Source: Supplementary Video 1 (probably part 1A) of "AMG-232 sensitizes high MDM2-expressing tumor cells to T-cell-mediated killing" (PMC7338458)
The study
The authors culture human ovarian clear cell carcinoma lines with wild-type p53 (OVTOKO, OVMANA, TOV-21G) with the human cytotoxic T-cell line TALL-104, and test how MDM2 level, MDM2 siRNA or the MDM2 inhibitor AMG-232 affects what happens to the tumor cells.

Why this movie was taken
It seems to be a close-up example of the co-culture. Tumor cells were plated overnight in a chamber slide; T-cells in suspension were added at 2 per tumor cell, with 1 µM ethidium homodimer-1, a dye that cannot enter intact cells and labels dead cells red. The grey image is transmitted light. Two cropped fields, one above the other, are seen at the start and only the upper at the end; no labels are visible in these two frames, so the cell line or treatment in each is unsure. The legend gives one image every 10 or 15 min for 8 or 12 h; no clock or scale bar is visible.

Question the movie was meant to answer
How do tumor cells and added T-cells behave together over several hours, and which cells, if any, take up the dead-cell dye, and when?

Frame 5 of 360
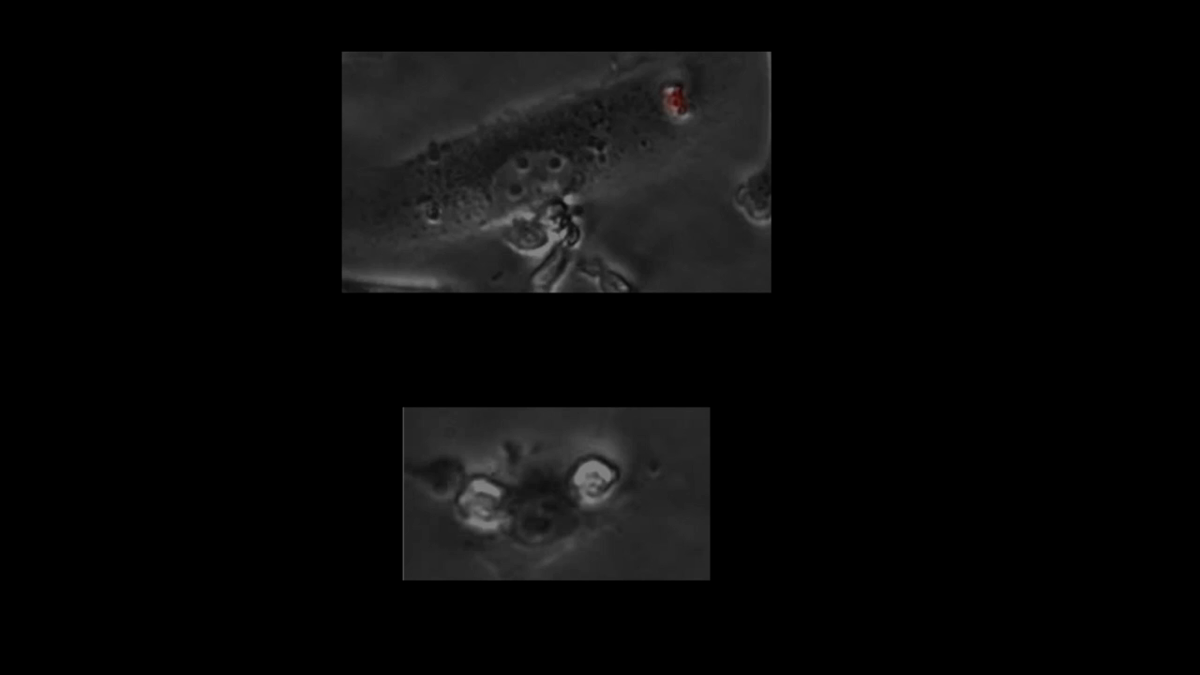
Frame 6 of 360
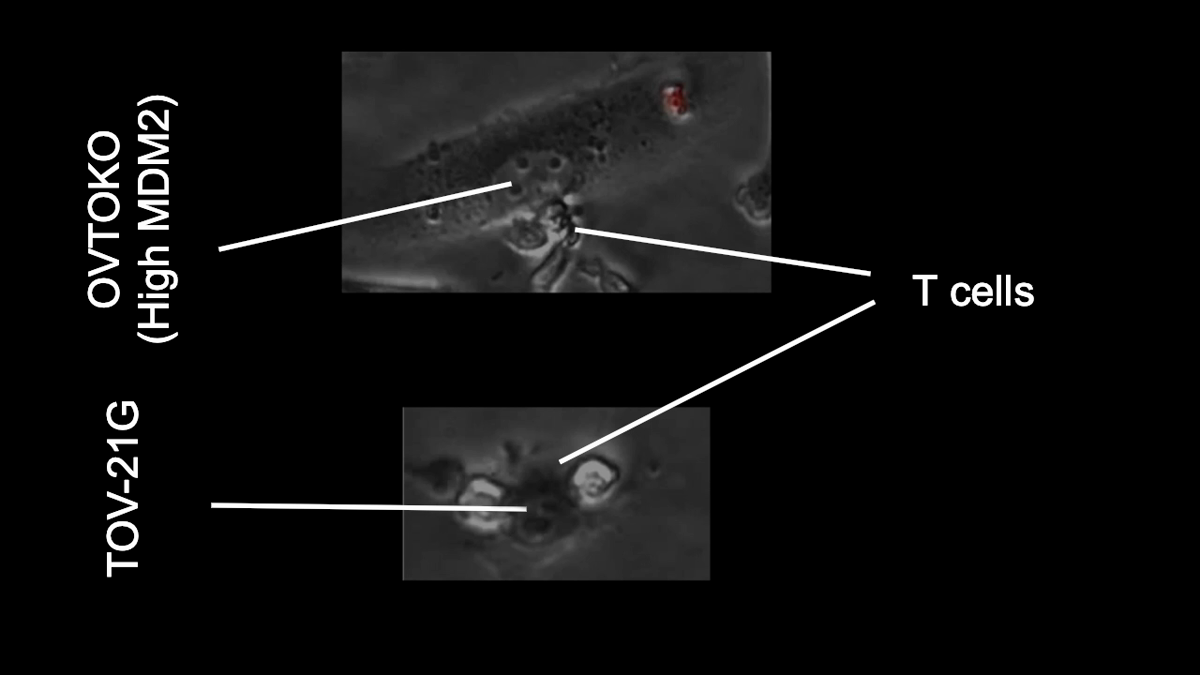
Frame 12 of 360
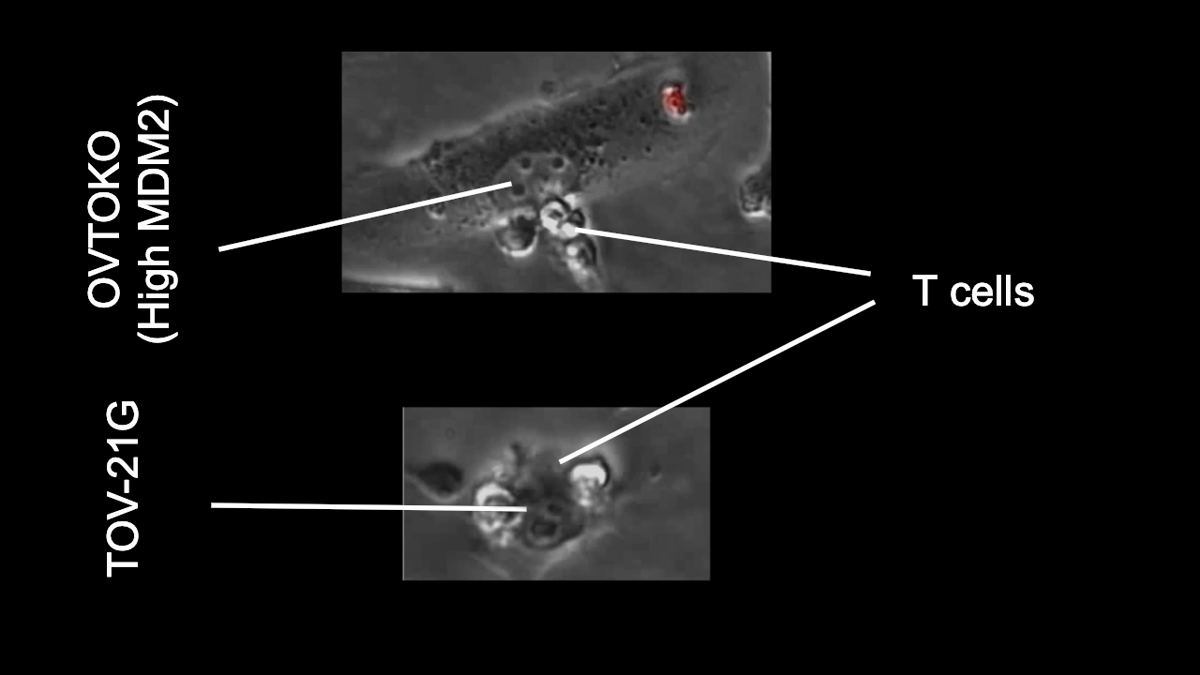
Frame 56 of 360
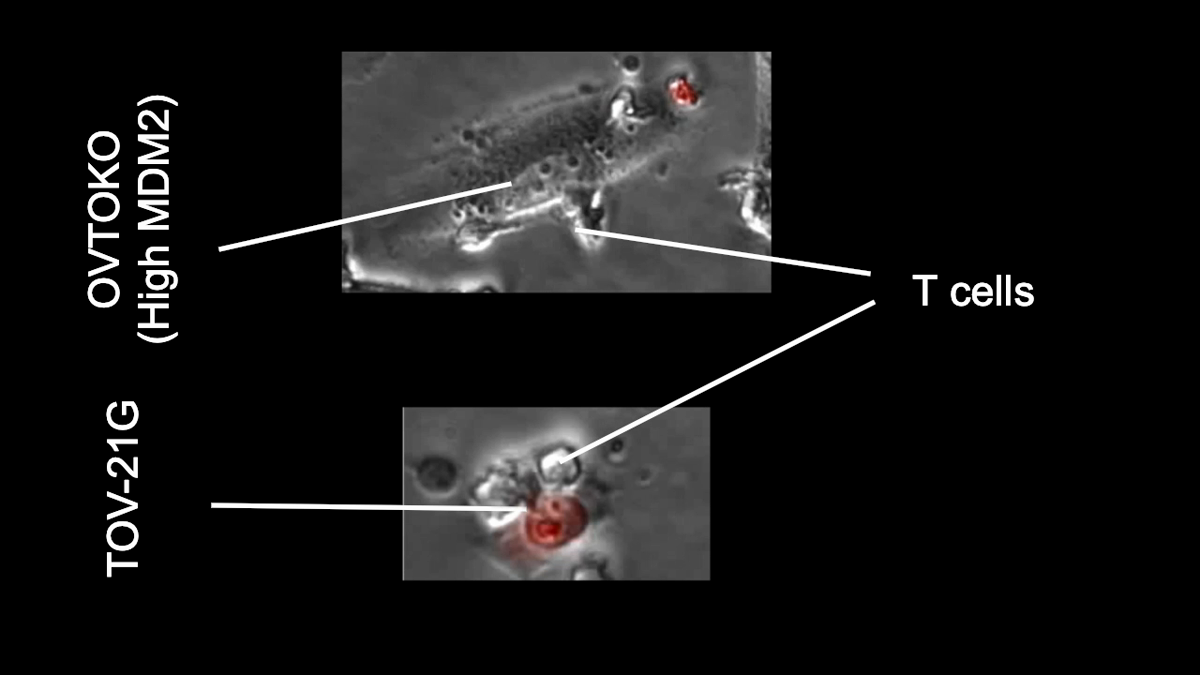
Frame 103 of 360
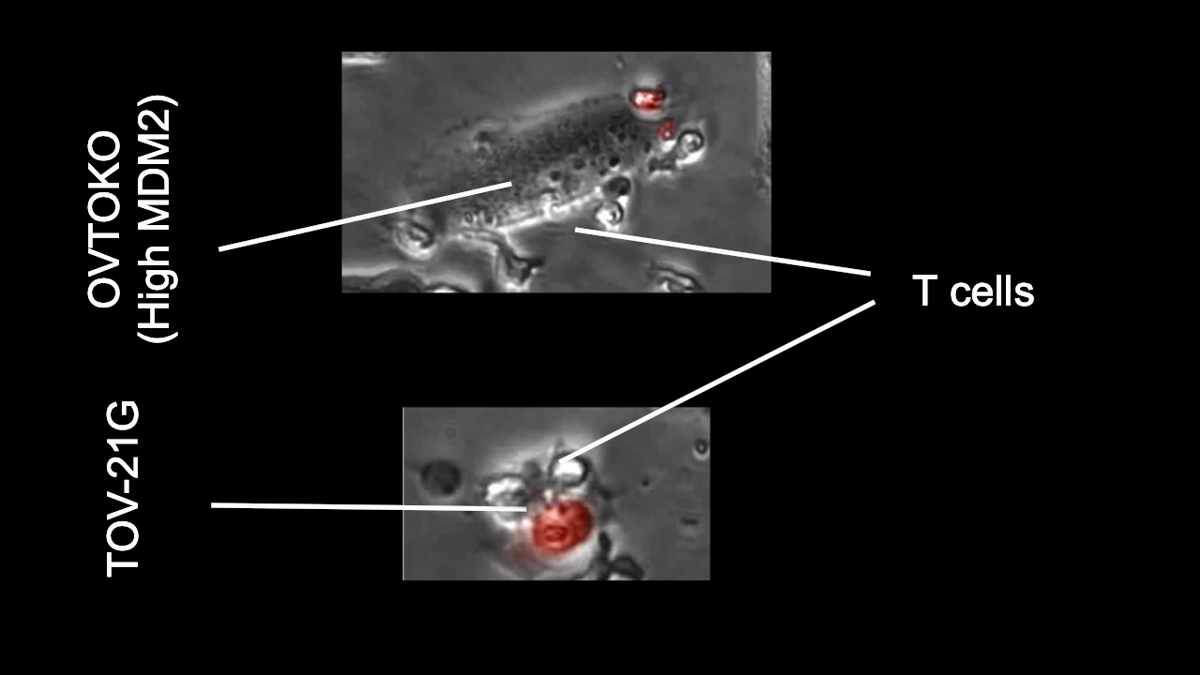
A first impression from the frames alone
TOV-21G takes up dye soon after T-cells converge on it, cytoplasm before nucleus, without obvious blebbing or nuclear break-up. Seen: T-cells flank the cell at frame 12 and lie over and against it by 22. Dye is obvious by 32 (my notes put clear onset at 25). An oblique cytoplasmic haze comes with a nuclear ring and nucleolus-like spot, and the nucleus is full by 103. The nucleus stays a single round body and the attached T-cells stay dark. Established: the dye binds RNA as well as DNA. Inference: early plasma-membrane rupture, such as perforin-led lysis, fits better than slow apoptosis followed by secondary necrosis. Two T-cells acting together could also matter. At roughly 10 min per image, brief blebbing could be missed.

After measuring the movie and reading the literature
Attacked tumor cell fills with dye gradually
One tumor cell touched by two killer T-cells took up a dead-cell dye first in its cytoplasm and then, over about a dozen images, in its unbroken nucleus; this shows a leaking membrane but not which type of death it died or that the T-cells caused it.

First, what could not be tested: no caspase, phosphatidylserine or perforin readout exists here, so the mode of death and the T-cells' causal part remain inference.

The featured TOV-21G cell does show the dye order that the first reader described. With one T-cell already at its side and a second closing in, it has no red in its first two images, faint red at the third (frame 19) and clear red at the fourth (frame 25). Cytoplasm leads nucleus for two to three images (14.9 against 5.3 at frame 25), then levels near 30, while the nucleolus-like spot and finally the whole nucleus rise to the display ceiling. The nucleus remains one body. Colour is blocky, so the ring pattern at onset is not reliable. 'Soon after contact' and 'no blebbing' are not established, because contact predates the movie and only two images precede dye.

The order is not general: 2 of 4 contacted cells show it, this one and one in File #2 (16.7 against 2.3). Another File #2 cell shows no lead, and in File #1 the nucleus leads.

The evidence does not favour lysis over apoptosis. One other co-cultured TOV-21G cell balloons about three images before its nucleus reddens. A cell dying without T-cells also ends as one round red nucleus without obvious blebbing, so an intact nucleus is no mark of T-cell lysis.

Speed was not measured by the first reader. The featured nucleus takes about 11 image intervals from 10 to 90% of its displayed maximum; five other co-cultured TOV-21G bodies take 4 to 22; the one T-cell-free cell takes 1. That speaks against a single sudden rupture. But the File #1 contacted cell takes only 3, the bodies were hand-picked, the display clips, wells differ and there is one comparison cell, so slow leak as a T-cell effect stays a lead.

A T-cell-associated leak is likely (about 80%); red bodies number 14 with and 2 without T-cells in one field each, not normalised. Primary lysis and apoptosis with secondary leak are about equally likely.

The source paper shows this cell as Video 1C and plots endpoint killing (Fig 1b), without dye order, rate or death mode. Primary necrosis and apoptosis with secondary necrosis after CTL contact are already separated with a caspase reporter in PMC9043813, and multi-hit damage in PMC8410835. This is a new case of a known kind.

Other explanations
1. Apoptosis then secondary leak (40%). For: contact precedes the movie; only two images precede dye; 1 co-cultured TOV-21G in File #2 shows a spherical balloon at frame 20, about three images before nuclear dye at frame 39. Against: no nuclear break-up in the featured cell. Untested: caspase, annexin V.
2. Gasdermin-type lysis (within the 20% other). For: balloons in File #2 and whole nucleus. Against: no marker, and no balloon clearly belonging to the featured cell; a dark sphere at upper left is there from image 1 and may be debris.
3. Death unrelated to the T-cells (about 15-20%). For: 1 large red body appears without T-cells, nucleus whole, no visible bleb beforehand. Against: fewer red bodies alone, and that cell filled in 1 interval.
4. Slow filling set by dye supply, crowding, display limits or different wells rather than by the membrane (about 40% as an account of the slow rise). For: 1 uM dye, many dead bodies, clipped display, File #1 cell intermediate at 3. Untested: no matched dye control.
5. Compression artefact giving the order (about 10%). For: blocky colour at onset. Against: holds over two to three images and repeats in a second cell, while two others give no lead or the reverse.

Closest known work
Nearest opened: PMC9043813 (passages). CTL kill NALM6 targets by primary necrosis, apoptosis or secondary necrosis, separated by a caspase FRET sensor. Same question; that paper has the caspase readout missing here and a leukaemia target.
PMC8410835 (passages opened): solid tumor cells die by added sublethal CTL hits with perforin pores and nuclear envelope rupture; contact-to-death lag 1.8 +/- 1.5 h, with CTL staying on the corpse. Same: several T-cells, lasting attachment. Differs: damage reporters, no account found of two-compartment dye filling.
PMC3171411 (passages opened): perforin doses that deliver granzyme exclude propidium iodide; higher doses give PI-positive necrosis. Early dye entry suits high perforin but does not prove it.
Abstract only: PMC10265152 (CD8 cells shifting from apoptotic to necrotic killing with age) and PMC6994697 (label-free separation of apoptosis from lytic death).
Left as new: only the compartment order in 2 of 4 cells and the slow filling compared with one T-cell-free cell.

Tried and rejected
A full-movie float trace ran out of memory and was redone on a crop. Template matching found no convincing match of the 1C or 1A cell in the 1B field (best 0.60 and 0.52; same-field control 0.84), so the repeat is probably, not provably, a different cell. An OVTOKO rise was too noisy to use. 'Two T-cells acting together' could not be tested; the File #1 cell filled faster (3 intervals) with one visible T-cell, which does not support it, though its line and history are unknown. Nuclear shrinkage was rejected because of the focus change. The second T-cell-free red body (20 px) was too small to time. The literature search found no direct test of ethidium homodimer RNA kinetics.

